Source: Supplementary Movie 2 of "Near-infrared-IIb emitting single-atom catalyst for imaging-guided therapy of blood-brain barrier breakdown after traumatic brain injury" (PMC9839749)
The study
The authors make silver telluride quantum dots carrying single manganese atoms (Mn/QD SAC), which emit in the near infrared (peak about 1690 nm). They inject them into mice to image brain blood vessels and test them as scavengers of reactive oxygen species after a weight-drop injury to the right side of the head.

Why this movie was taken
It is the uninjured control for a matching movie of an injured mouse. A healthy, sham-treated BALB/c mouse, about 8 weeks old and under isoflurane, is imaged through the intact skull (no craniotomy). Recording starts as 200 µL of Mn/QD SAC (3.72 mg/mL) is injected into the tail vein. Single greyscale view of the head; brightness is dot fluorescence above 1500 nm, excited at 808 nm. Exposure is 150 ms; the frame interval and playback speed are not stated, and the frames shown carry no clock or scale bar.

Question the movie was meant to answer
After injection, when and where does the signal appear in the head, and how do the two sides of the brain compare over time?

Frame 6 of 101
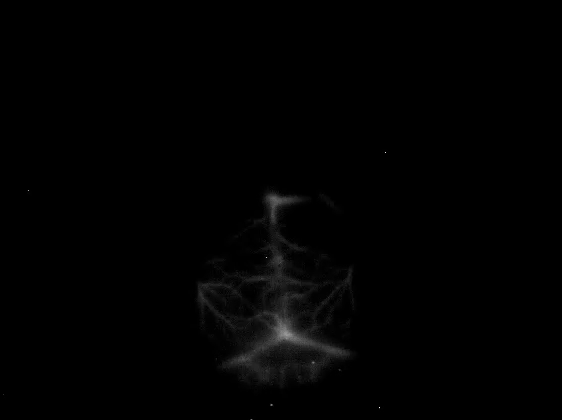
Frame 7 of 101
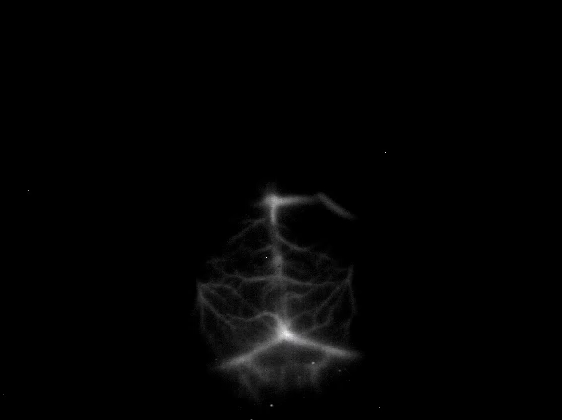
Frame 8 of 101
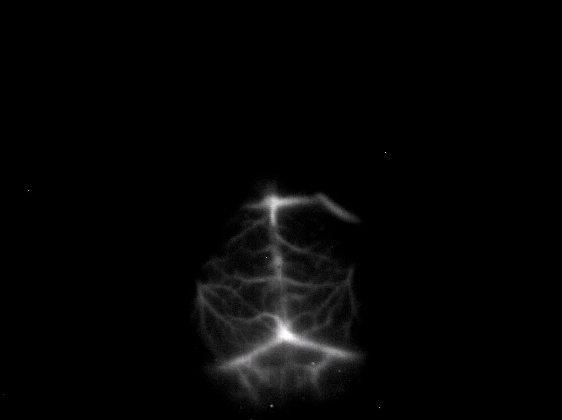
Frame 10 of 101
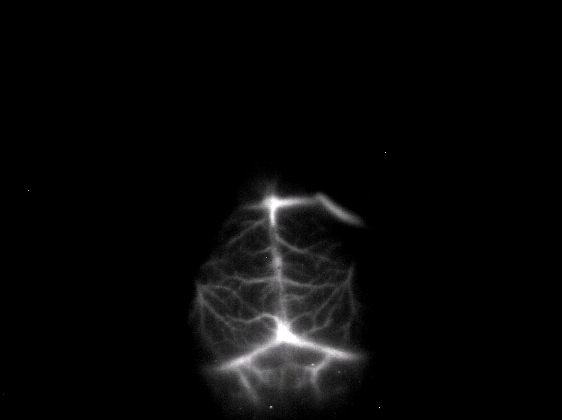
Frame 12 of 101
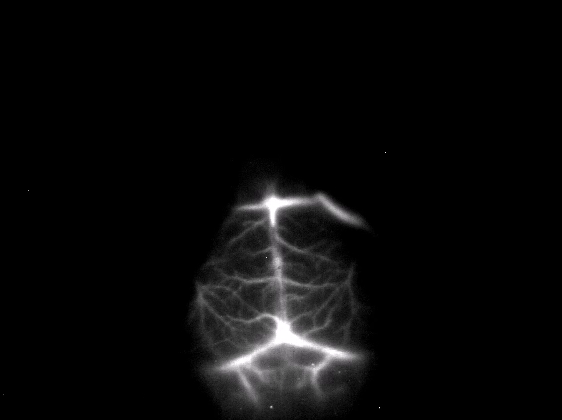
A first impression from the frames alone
Brain and face blood may compete for a shared rostral outlet, with opposite winners on the two sides. Seen: on one side the transverse rostral vessel and the oblique vein fill almost with the brain's veins (frames 6-10) and then fade with them. On the other side the transverse vessel fills late (frames 8-15) and tapers out laterally. Its oblique partner appears only from frames 16-19, together with a snout branch, and brightens while the brain fades, becoming one of the brightest vessels in the head. On the early side, a snout branch appears only around frames 26-30. Established: mouse rostral rhinal veins connect through the skull with the superficial temporal vein system, and flow in such links can vary in direction. Inference: the early oblique vein first carried mainly brain outflow. On the other side, dot-free facial blood may have occupied or diluted the common outlet and held back brain outflow. This would be a dynamic exchange between brain and face drainage in an uninjured mouse, not simply a slow side. Simple dilution, compression or anatomical variation could also explain it.

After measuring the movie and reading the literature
Two front head veins fill very differently
In one healthy mouse, the oblique vein at the front right of the head lit up with the brain's own veins, while its left partner stayed dark for about two more seconds and then brightened together with a vein from the snout, although both halves of the brain lit up together.

The decisive tests come first: flow direction, pressure and bone anatomy cannot be measured in this movie, and there is one healthy mouse. The cause is therefore untested.

Mouse brain blood leaves partly at the nose end. Two rostral rhinal veins run outward from the front of the sagittal sinus and, through a hole in the frontal bone, join the superficial temporal veins, which also collect blood from the eye region (PMC4466257). The vessels here match that layout; the names are inferred.

The asymmetry is real in this mouse (1 of 1). On the right, the oblique vein lights at frame 6 with the sinus, peaks with it at frame 14 and falls with it (correlation 0.93). On the left, the transverse vessel brightens from frame 8, yet the oblique vein reads zero through frame 13. It appears at frame 15 with the snout branch and follows it (correlation 0.98). Over 72 analysis choices per side, the transverse vessel's coefficient is 0.00-0.01 on the left and 0.63-1.35 on the right. The two cortices start and peak together, so the left brain is not slow.

Half of the first reading survives: the early vein carries mainly brain-timed blood. The exchange does not: the right vein never hands over to snout blood. The slow, smeared left transverse curve needs no facial blood. A lasting one-sided outlet bias is simplest.

Several measurements go against a clean version. The left oblique vein leads its snout branch by about one frame, and up to 26% of its early signal could be brain blood. So filling order does not confirm flow from snout to oblique, and only 'mostly' snout is justified. A 12-pixel head shift coincides exactly with the left onset; it did not carry the vein into view, but could have released a compressed vein. Black clipping hides weak signals.

Competition is not excluded. In the injured mouse's intact left side the oblique vein fills at frame 7 and the snout branch at 25-27. Thus 2 of 2 brain-timed sides receive face blood late, and the one other measurable side early. Three sides from two animals are not a rule.

The paper reports equal cortical perfusion, while its Fig. 4d at 2 s shows the one-sided vein without comment. Its static views show both oblique veins bright, so the difference lies in timing and source, not in a missing left vein. What is left as new is this first-pass split at a known junction: a modest case, worth repeating with flow measurement.

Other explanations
1. Pressure competition between face and brain blood (about 20%). For: on 2 of 2 promptly brain-timed sides (healthy right, injured mouse's left) the snout branch is late (23-27), and on the 1 side without it is early (15-16). Against: 3 sides, 2 mice, one injured; no hand-over on the right; left transverse needs no facial term; its decisive tests (direction, pressure, compression) cannot be run here.
2. Passing compression by nose cone or posture, released by the head shift (about 15%). For: shift and left onset coincide, and a small brain contribution (median b 0.08) fits best after the shift. Against: left transverse rises smoothly through the shift, and no clear brain bolus follows while it is still at 140-180.
3. Dilution by dye-free facial blood (about 6%). For: a strongly diluted stream could lie below the clipped black level. Against: does not explain the slow left transverse curve.
4. Display, drift or depth artefact (about 4%). Against: zero versus 158-182 in the mirror vein, and the same place later reaches 228.
A narrow or absent left bony opening would be one fixed cause within the best explanation; untested.

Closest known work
Nearest: PMC4466257 (opened as passages): mouse rostral rhinal veins drain through the frontal foramen into the superficial temporal vein that begins at the eye corner; suggests forward flow in the anterior sagittal sinus and either-way flow in valveless facial-orbital-cavernous links. Same: junction and outlet. Left as new: first-pass timing in one mouse showing the two outlets following different sources. That paper reports only minor calibre asymmetry in 10 C57 mice.
PMC10944460 (opened as passages): two parallel sagittal streams into left and right rostral rhinal veins, reduced in cerebral malaria; no face-versus-brain timing in the passages read.
PMC12021043 (opened as passages): NIR-II first pass and venous collaterals after sinus thrombosis; same method, different vessels and state.
PMC3654179 (abstract opening only): side-biased sinus drainage in human cadavers.

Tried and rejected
Side-by-side streams in the right oblique vein: centre shift under 1 px, too small. Breathing-linked sharing: right oblique fluctuates more (3.1% sd, 6.8-frame period) than left (1.4%) or sinus (1.0%), but respiratory head motion has the same rhythm. Slow left hemisphere: rejected, equal cortical curves. Filling order along the left path to prove snout-to-oblique direction: came out against it, if anything (oblique earlier by about 1 frame at low thresholds, no clear order at half-maximum). Injured-mouse source fit: poor (R2 0.60, oblique-sinus correlation 0.74), so only onsets are used. Full exchange from brain to face on the right: rejected.

